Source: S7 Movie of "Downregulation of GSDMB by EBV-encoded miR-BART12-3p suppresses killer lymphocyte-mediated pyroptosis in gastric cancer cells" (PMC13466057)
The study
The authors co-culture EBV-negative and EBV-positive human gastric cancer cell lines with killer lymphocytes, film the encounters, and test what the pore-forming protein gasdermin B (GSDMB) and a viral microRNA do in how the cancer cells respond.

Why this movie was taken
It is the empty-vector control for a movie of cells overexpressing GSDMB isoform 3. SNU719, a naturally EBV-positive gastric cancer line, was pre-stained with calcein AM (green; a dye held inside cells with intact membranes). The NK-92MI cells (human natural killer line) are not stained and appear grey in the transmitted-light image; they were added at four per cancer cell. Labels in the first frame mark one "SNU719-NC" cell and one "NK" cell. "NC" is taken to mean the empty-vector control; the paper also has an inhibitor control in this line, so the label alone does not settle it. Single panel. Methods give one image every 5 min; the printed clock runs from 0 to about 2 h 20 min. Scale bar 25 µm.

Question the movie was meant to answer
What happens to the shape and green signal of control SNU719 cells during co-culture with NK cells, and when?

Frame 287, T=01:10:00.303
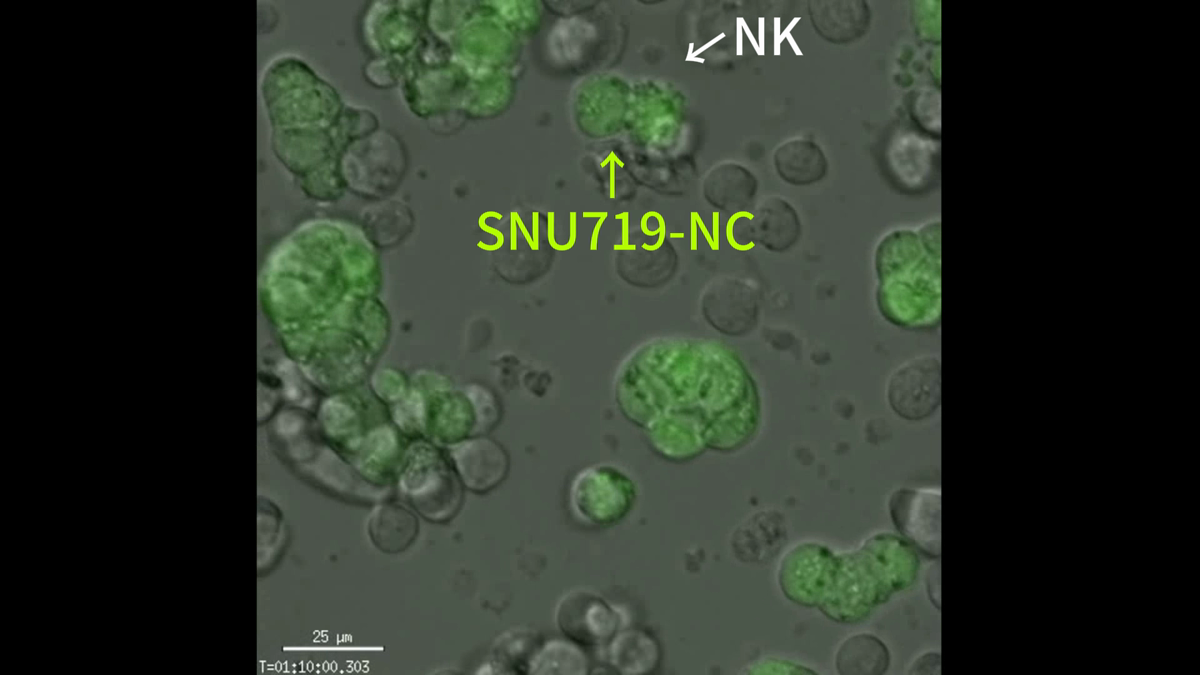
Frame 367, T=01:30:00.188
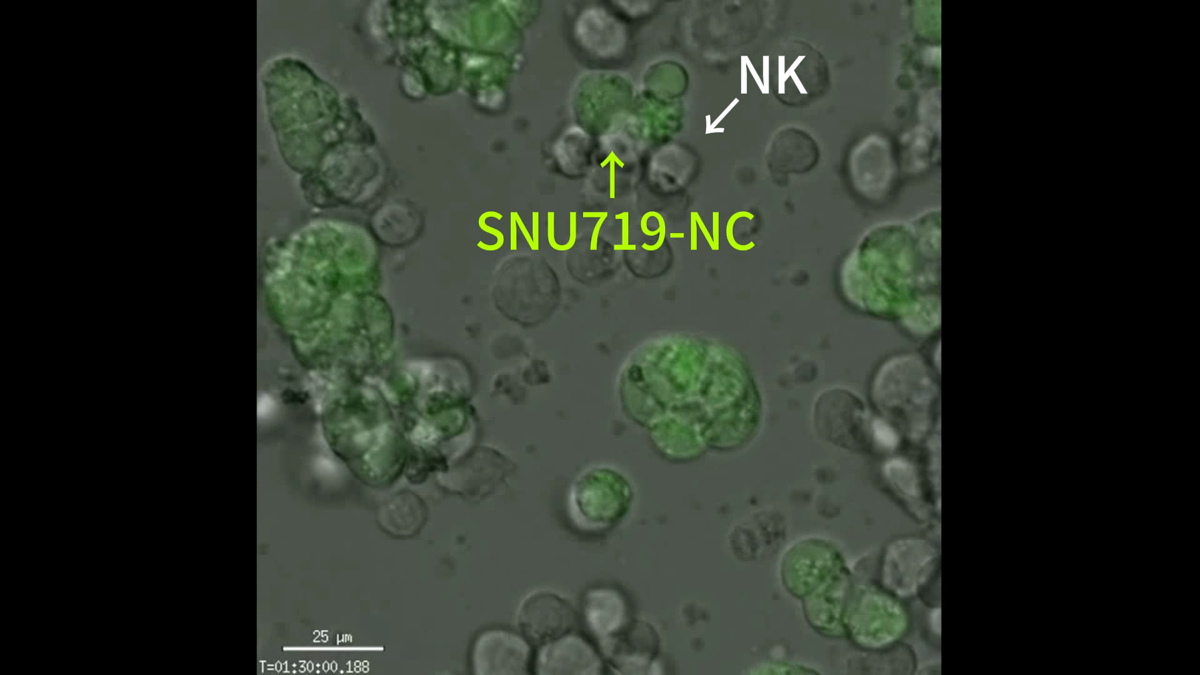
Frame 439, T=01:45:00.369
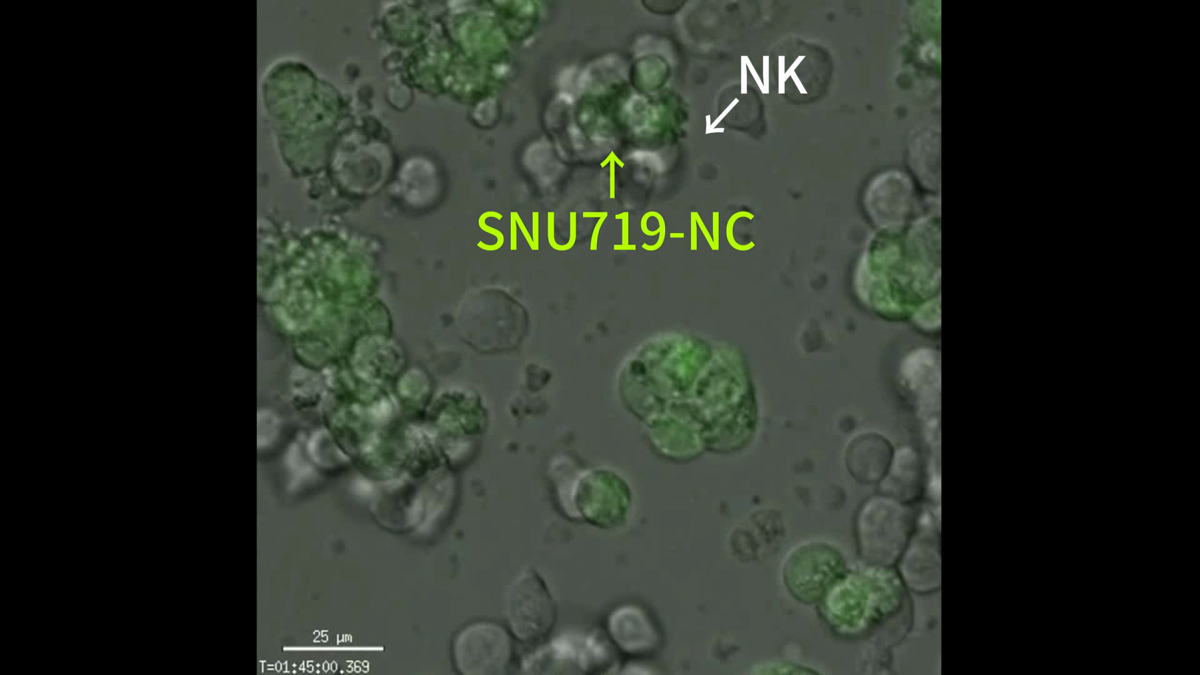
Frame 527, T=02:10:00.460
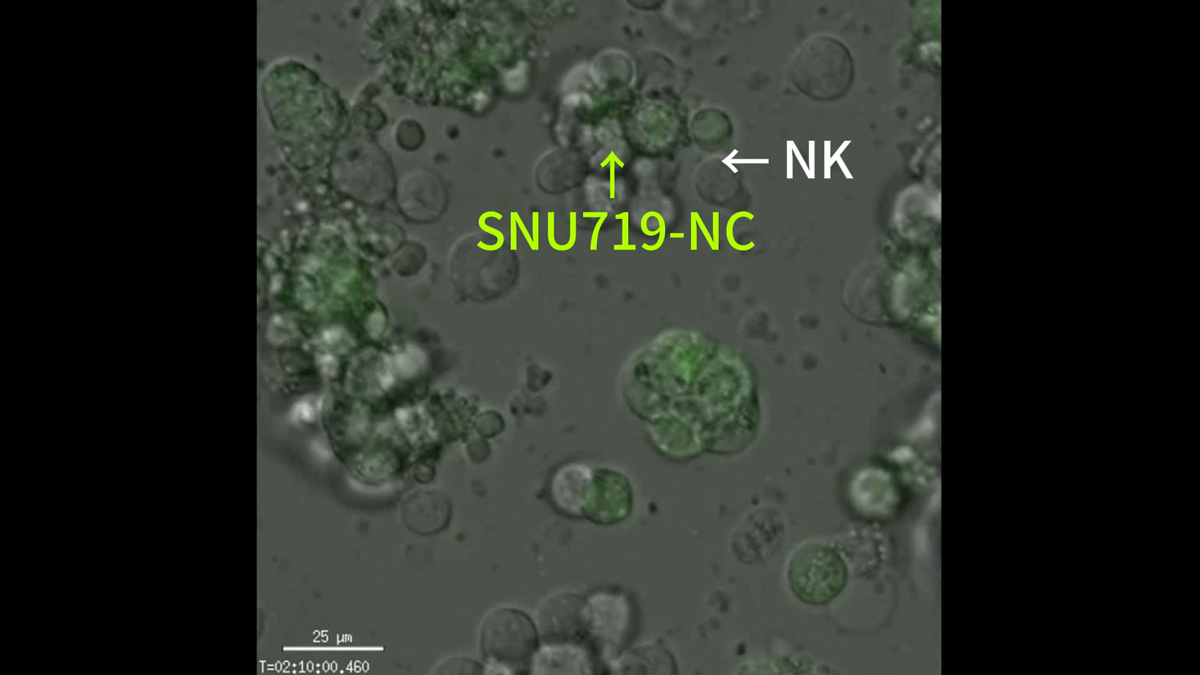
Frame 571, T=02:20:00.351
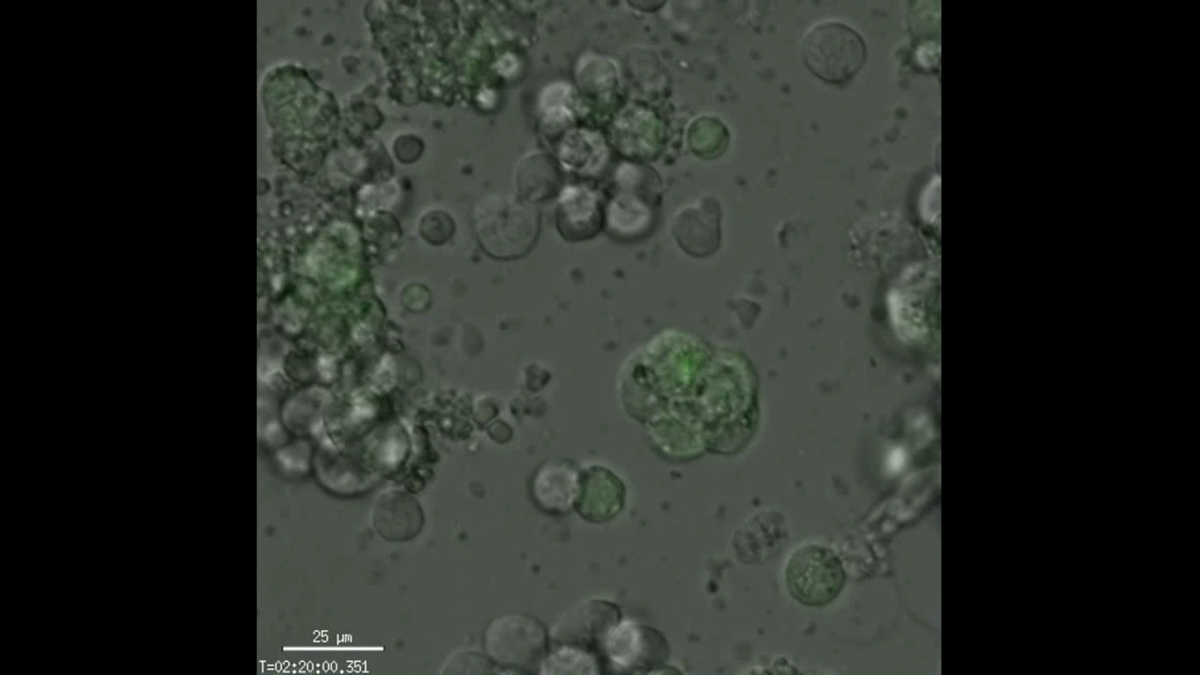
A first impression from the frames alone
One lobe of the edge cluster becomes a nearly dye-free bag between two time points, then folds, rounds again and vanishes. Seen: the outward lobe is a smooth dome with pale calcein at 1 h 35 to 1 h 45 min. By 1 h 55 min a grey, thin-walled bag about 17 µm wide stands at the same side, with a tapered NK cell on the cluster. The bag is smaller at 2 h, creased at 2 h 05 min, round again at 2 h 10 min and gone by 2 h 15 min, with a granular ghost nearby. Knowledge: swelling with dye loss fits membrane pores or secondary necrosis. Inference: arising where a filled lobe had been makes a cancer-cell origin more likely. Wilting and re-rounding would not fit one steady inflation. They could mean partial rupture and resealing, successive balloons, or a flexible bag turning out of focus. This matters because the movie is the control without added GSDMB isoform 3.

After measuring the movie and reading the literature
Two dye-free bags on dying control cancer cells
In a control movie of killer cells attacking cancer cells, two nearly dye-free bags appear on dying clusters, and one of them looks creased and then round again, but the movie does not show that a dye-filled lobe turned into that bag.

The movie shows unstained NK cells attacking calcein-loaded, EBV-positive gastric cancer cells without added gasdermin B isoform 3. The first reader reported that one lobe of the right-edge cluster emptied into a bag that wilted, re-rounded and vanished.

First, what went against it. If a dyed lobe had emptied, the cluster's green might have fallen as the bag appeared. It did not: 103k at 110 min and 113k at 115 min, although the field edge cuts the cluster and a small loss could hide. The bag's size, contrast and low dye at 115-120 min match an unstained NK cell, and rim contrast proved unspecific, since NK readings span 8.5-30.3. No membrane label, z-stack or faster imaging exists to settle origin or continuity.

What is seen. A pale, dyed dome sits on the outer face from 85 to 110 min. A grey bag about 17 µm tall stands there at 115 min, is smaller at 120 min, thin and creased at 125 min, round and pale at 130 min, and gone at 135 min. These are five images, each held for about 20 frames. The dome reads 15-22 calcein units and the bag 1.6-5.8, like NK cells; a wider mask gave up to 8.3, so traces of dye or blur remain possible. The cluster then loses its dye, from 99k at 120 min to 7k at 135 min.

A second balloon, not in the first report, grows on a granular dying remnant in the lower-right cluster, from about 13 to 21 µm between 125 and 135 min, without calcein. So 2 of about 10 green objects in this field carry such bags; 1 of 2 creases and rounds; none is shown to reseal.

In five other movies, sampled frames showed no crease-and-round bag. Isoform 3 and inhibitor movies showed dye-filled balloons. Display gain differs, so the contrast is suggestive only.

The paper scores ballooning as pyroptosis and plots about 6% in this control, with points up to about 17%; its vector panel appears to be this field later, marked non-pyroptotic. Large blebs with leakage after NK attack are known (PMC8323222). No GSDME band is visible in this line; mechanism is untested.

Verdict: the later bag is probably a leaky balloon of a dying cancer cell (about 60%), ordinary in kind. An NK cell at 115-120 min, or throughout, is not excluded. Lobe-to-bag conversion and resealing are not shown.

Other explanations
1. NK cell at 115-120 min, then a separate cancer-cell ghost at 125-130 min (about 25%, overlapping the 60% above, which concerns only the later bag). For: NK-like size, contrast, flat contact, flat cluster calcein. Against: no free in-plane NK beside that face at 110 min; arrival from out of plane or off field is possible.
2. NK cell or dying NK cell throughout (about 20%). For: dye near NK level; some NK cells in this field are large and pale. Against: thin wall at 125-130 min and timing with the cluster's dye loss. Not excluded without a label.
3. Successive cancer-cell balloons rather than one: compatible with the 60%; five-minute gaps cannot separate them.
4. A flexible or constant bag tilting, being pressed or leaving focus: can explain size, crease and re-rounding at least as well as rupture and resealing. Global sharpness was stable (2.43-2.61), but local focus changed as cells moved in height.
5. Repeats, bleaching, display: images are repeated 20-fold and green fades field-wide (central cluster 28 to 8); these do not create the membranes seen in transmitted light.
6. GSDME pores: weak; no visible GSDME band in SNU719 (Fig 1I). The movie cannot identify any pore.

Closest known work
Nearest opened: PMC8323222 (opened in passages). Same: NK attack causes leakage and large blebs on some epithelial cancer cells. Differs: primary NK cells, other lines, granzyme-induced necroptosis. Left as new: only the dye-poor state of two bags and one crease-then-round sequence, in this line.
PMC13466057 (source, opened in passages and figures): same assay; ballooning in a minority of controls plotted; bag shape changes not described in what was read.
PMC12697764 (opened in passages): secondary necrosis can proceed without GSDME; toxin or drug trigger, HeLa, no NK cells.
Not opened, abstracts or titles only: PMC9754625, PMC12779560, PMC12401683 (membrane rupture proteins); PMC10154425 (GSDMB isoforms); PMC8720079 (GSDME perforation). Leads only.

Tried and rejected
Circle fit of the edge bag and of the second balloon at 140 min (both failed). Reading the event as about 100 frames (20-fold repeats). Lobe emptying as source of the bag (not supported). Rim contrast as a ghost-versus-NK test (not specific: NK readings 8.5-30.3). Bleaching or global focus as sole cause. Strict absence in other movies (sampled only).

